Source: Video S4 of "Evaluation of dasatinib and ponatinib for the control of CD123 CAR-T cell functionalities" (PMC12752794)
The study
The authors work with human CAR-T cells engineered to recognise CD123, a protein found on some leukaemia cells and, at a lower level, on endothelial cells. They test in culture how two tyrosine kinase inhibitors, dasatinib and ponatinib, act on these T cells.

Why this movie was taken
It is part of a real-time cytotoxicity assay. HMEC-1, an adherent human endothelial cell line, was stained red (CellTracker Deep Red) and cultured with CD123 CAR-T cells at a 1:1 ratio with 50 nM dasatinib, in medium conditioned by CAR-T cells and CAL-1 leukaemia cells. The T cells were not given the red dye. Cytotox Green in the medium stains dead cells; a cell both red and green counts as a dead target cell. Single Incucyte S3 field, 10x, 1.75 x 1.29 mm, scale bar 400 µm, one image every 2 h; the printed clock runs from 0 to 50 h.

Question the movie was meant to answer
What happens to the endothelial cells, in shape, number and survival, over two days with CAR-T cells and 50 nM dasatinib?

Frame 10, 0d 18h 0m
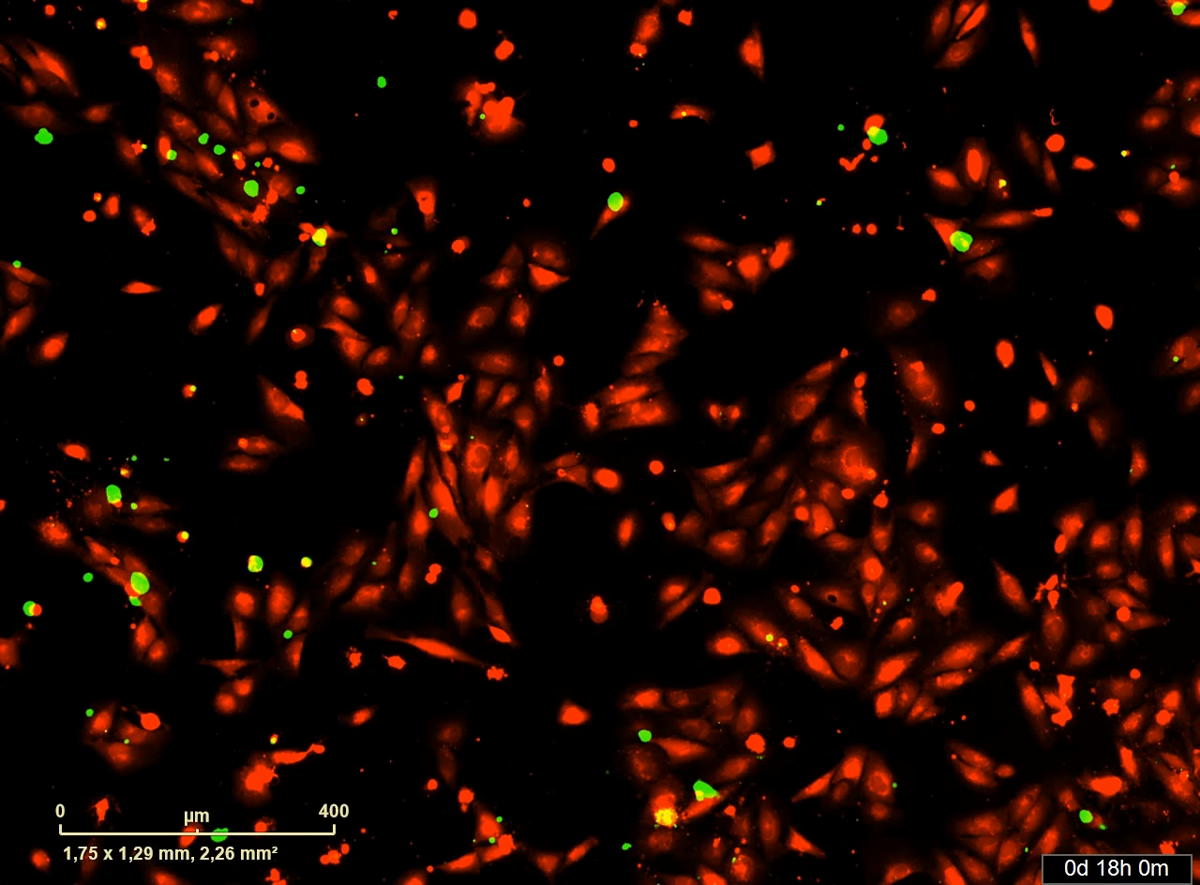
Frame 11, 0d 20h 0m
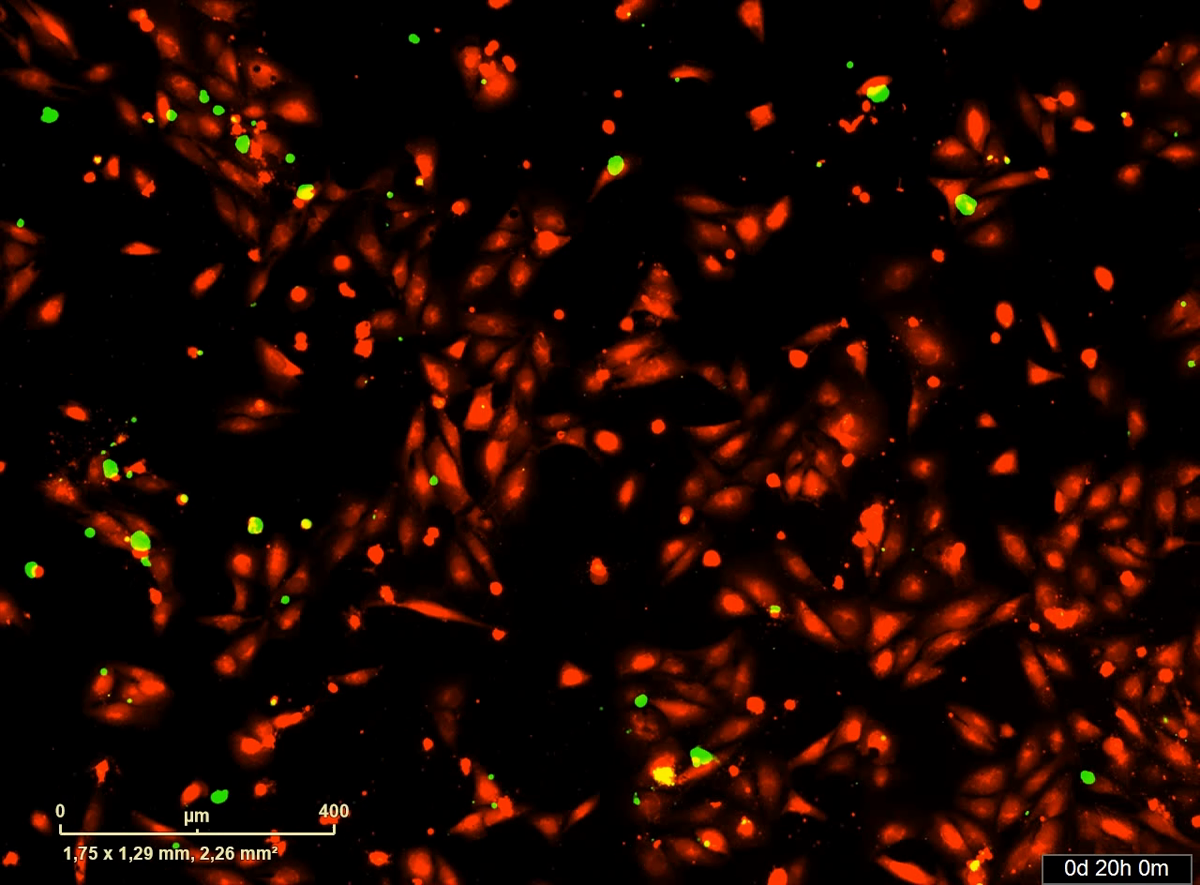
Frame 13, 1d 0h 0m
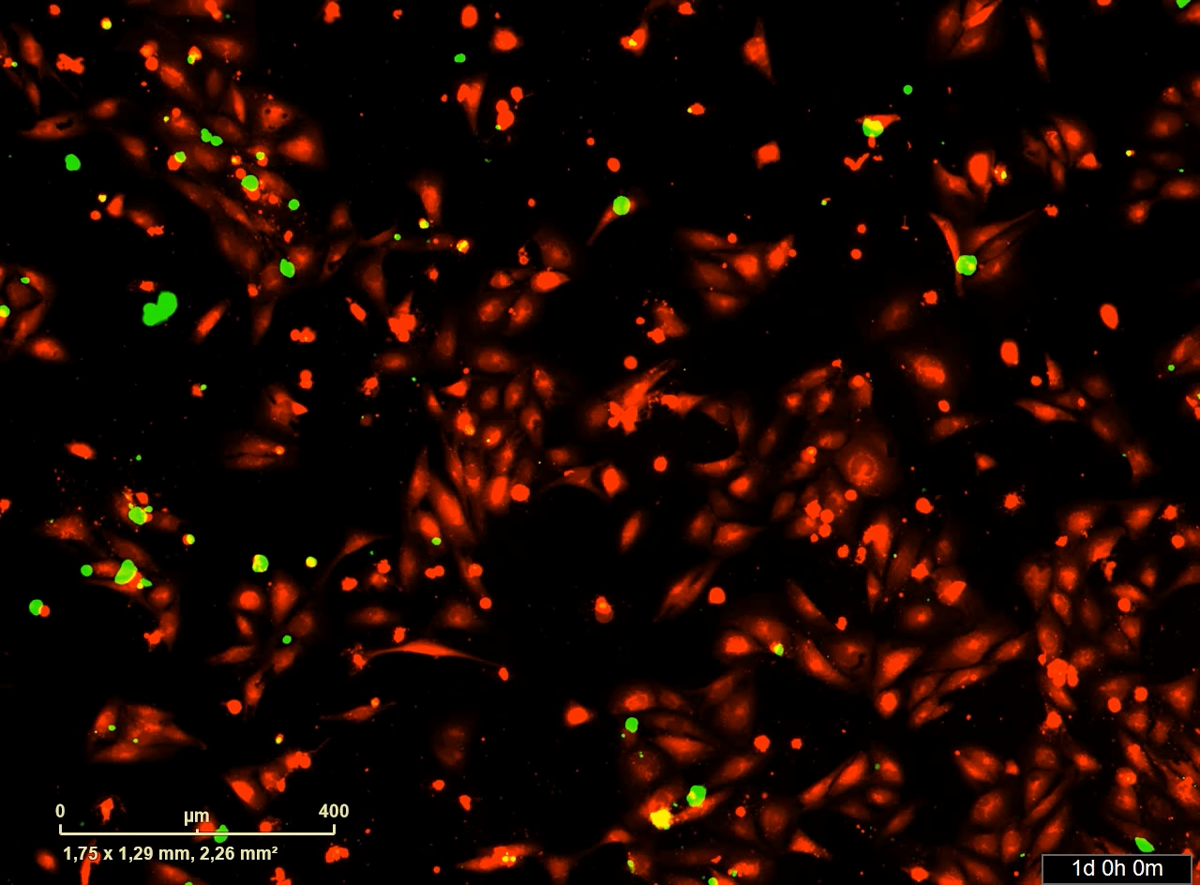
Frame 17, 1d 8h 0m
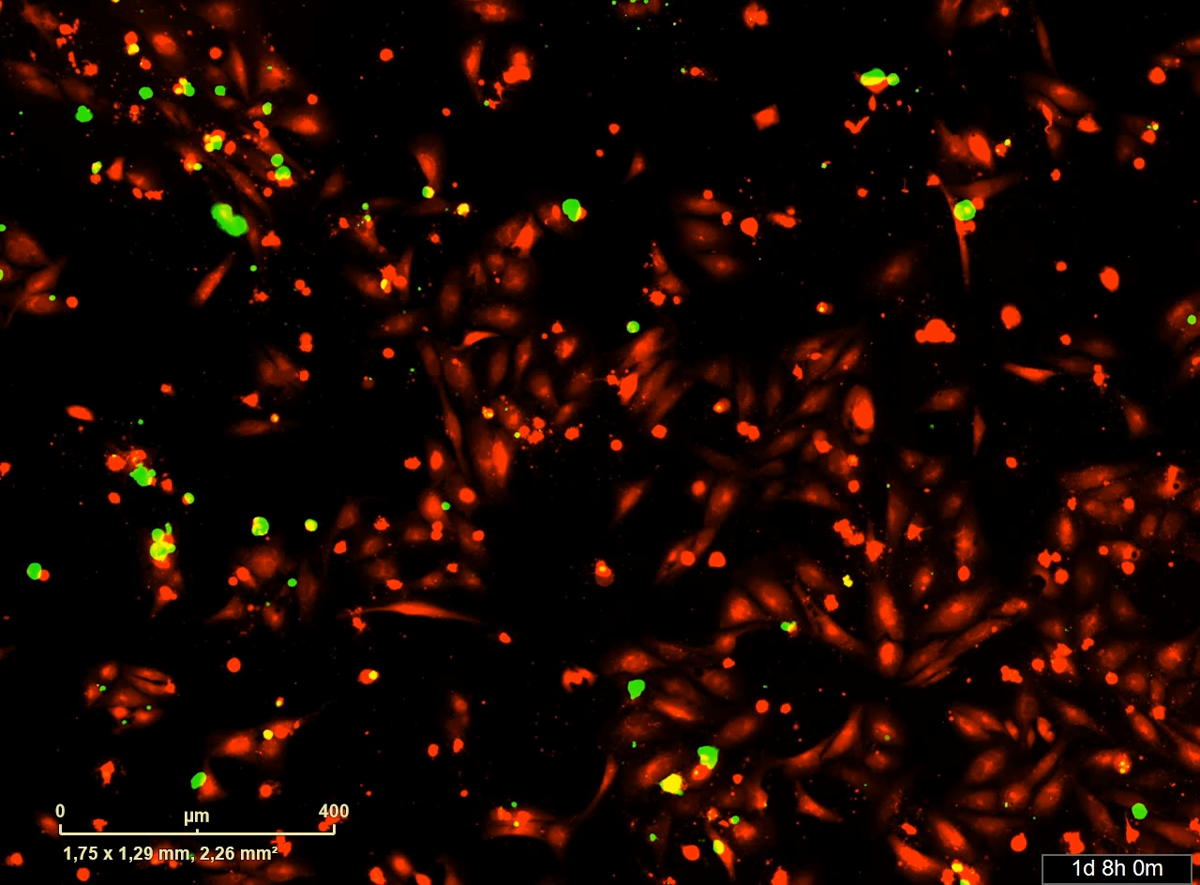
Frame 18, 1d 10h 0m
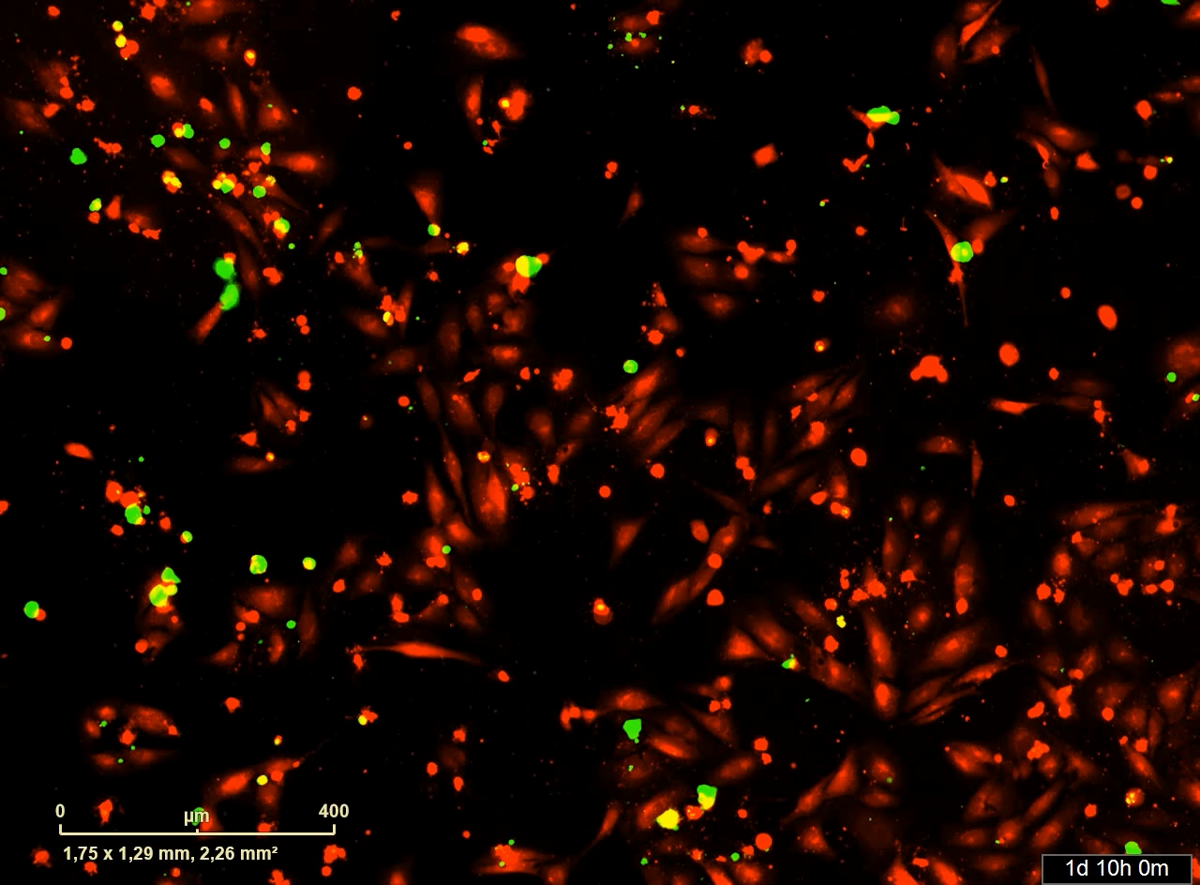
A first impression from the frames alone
Dye-free holes or notches appear in spread endothelial cells shortly before they collapse. Seen: at 18 h a flat cell in the right-hand central cluster carries a sharp dark spot, and by 20 h it and its neighbours have pulled into a lobed mass. At 20 h a lower-cluster cell has a deep notch, and by 22 h it is a small lobed Cytotox-positive body. At 48 h a bright, rounding mass in the fan-shaped cluster has a dark hole and is broken up by 50 h. A left-hand cell with a dark perinuclear spot gives way between 48 and 50 h. Inference: live T cells carry no dye, so a T cell pressed into, crossing or engulfed by a loaded cell would show as a dark imprint. Vacuoles formed during death would look similar. If the imprints are T cells, the film contains hidden contact data that links contact to contraction before lysis.

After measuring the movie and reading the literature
Dark holes in endothelial cells aren't death warnings
Round dye-free holes do open inside some blood-vessel cells cultured with CAR-T cells, but in this film four of five such cells stayed spread for at least 10 hours; one hole of five followed later took up the dead-cell dye, as a swallowed, dying cell might.

No film lacks T cells, and there is no T-cell label, z-stack or aligned phase image, so what fills the holes cannot be settled here.

The first reader saw dark spots in spread endothelial cells and proposed that they precede collapse, perhaps because undyed T cells press into the cell. The spots are real. The 18 h spot is about 12 µm across and loses most of the red signal, and similar holes occur in this film and in the no-drug film.

The timing fits 2 of the reader's 4 examples: the 18 h cell and the notched cell change within 2 h. The left-hand cell had carried its hole for 10-12 h before it was lost, and the fan-cluster case was not confirmed. Other cells kept holes for long: one gained them at 12 and 16 h and collapsed around 36 h; another was still spread at the end. Over 10 h, 4 of 5 clear hole cells survived, where matched hole-free points predict 2.7. The no-drug film goes the other way: 1 of 6 survived by tracker and none by eye, where 2.1 are expected. Pooled with two doubtful groups, 6 of 13 survive by tracker and 5 of 13 by eye, against 6.0 expected. So there is no demonstrated excess loss, and no protection either; the numbers are small.

One of five followed hole sites is suggestive. C1's upper hole shrank and filled from 20 to 26 h, then a Cytotox-positive dot appeared there at 28 h and stayed with its spread, red host until 34 h. That is seen. That it was a swallowed cell dying in a vacuole is inferred. The other four sites never turned green, and 4 of 233 hole-free points gained lasting green, so one chance match among five is roughly an 8% event. Empty vacuoles remain the better guess for most holes.

The source passages and figures I looked at (Figures 6, S3, S4) do not report holes or engulfment. The HMEC-1 mask fills holes up to 500 µm², which would erase them. Whether a living host with a dead passenger would be counted as dead is untested.

Lymphocytes inside other cells are well known: killer cells die in vacuoles of carcinoma cells, NK cells may kill the host from inside, and CD4 T cells stay in hepatocytes for over 22 h. The nearest paper reports HUVEC hosts in under 1% with two lymphoid lines. CAR-T cells in HMEC-1, followed over hours, would be a new example of a known process, with one candidate here. The archived phase images should be checked first.

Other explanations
1. Empty vacuoles or macropinosomes. For: round, stable, 4 of 5 followed sites never green. Against: C1's conversion. About 55% for most holes, 30% for C1's upper hole.
2. T cell pressed on or crossing from outside, with the hole shortly before collapse (first reader's link). For: 2 of the reader's 4 examples are lost within 2 h; S3 hosts lost 0-1 of 6 surviving 10 h, 2.1 expected. Against: 4 of 5 clear main-film hosts survive 10 h; a motile T cell would not be expected to hold its place; in widefield a cell lying on top would not by itself remove red signal. About 10% as a general rule; open for the 18 h cell, the notch and S3.
3. Vacuoles of dying cells. For: 18 h cell, S3. Against: C1, FR and C3 last 10 h or more. About 15% overall, more likely in S3.
4. Gaps between cells, or compression and alignment artefact. For: several detector groups are gaps. Against: clear holes persist across stage jumps. Under 5% for C1, L and FR.
5. Dead cell or debris settled on C1 by chance. Background 4/233. About 20% for the green dot.

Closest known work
NEAREST: PMC3610684 (opened, passages), a survey of immune cells inside tumour and normal cells; HUVEC scored below 1% with NK92MI and MOLT-4 and 0% with CCRF, Raji, HL-60 and U937. Same: human endothelial host, lymphoid cell inside. Differs: no CAR-T cells, no HMEC-1, 4 h assay. Left as new, if confirmed: CAR-T cells in HMEC-1, and the hours-long fate of host and inner cell (one candidate).
PMC3824662 (opened, passages): CD4, CD8, NK and LAK cells enter MCF7, are wrapped in a vacuole and die by apoptosis. Same: vacuole, inner death. Differs: carcinoma host.
PMC9016064 (opened, passages): NK92MI inside liver cancer cells mostly kill the host; under 13% of inner cells die in 24 h. Differs: NK line, carcinoma host; mostly the opposite of C1.
PMC7057271 (opened, passages): hepatocytes enclose live CD4 T cells, which can stay over 22 h. Differs: hepatocyte host.
Abstract only: PMC5712531 (endothelial cells as non-professional phagocytes); PMC8121105 (transcellular T-cell crossing of endothelium); PMC10669708 (vacuoles persist, seemingly empty, after an engulfed cell is cleared).
Eight searches returned no paper on CAR-T cells inside endothelial cells; the search covers openly licensed titles and abstracts only.

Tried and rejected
- 'Holes precede collapse' as a general rule: 4/5 clear main-film hosts survive 10 h, 2.7 expected. Against my reading: S3 hosts 1/6 by tracker, 0/6 by eye, 2.1 expected, and 2 of the reader's 4 examples did go within 2 h.
- Any protective effect of holes: not claimed; pooled survival is 6/13 (5/13 by eye) against 6.0 expected, and lasting holes are easier to find.
- First strict detector missed named holes; the loosened one finds L and FR, still misses the 18 h spot. Counts are not used as rates.
- g0 (a gap by eye; lost by 8 h) and g5 (faint peripheral spots; survived) are left out of the five-cell count but included in the pooled one. fanB is excluded: one later frame, tracker lost it although visible.
- Tracker limit: it scored S3 g4 as surviving when by eye the cell had rounded up.
- Drug versus no-drug hole rate: not compared, because spread area differs.
- Green as a general signature: 1 of 5 sites.

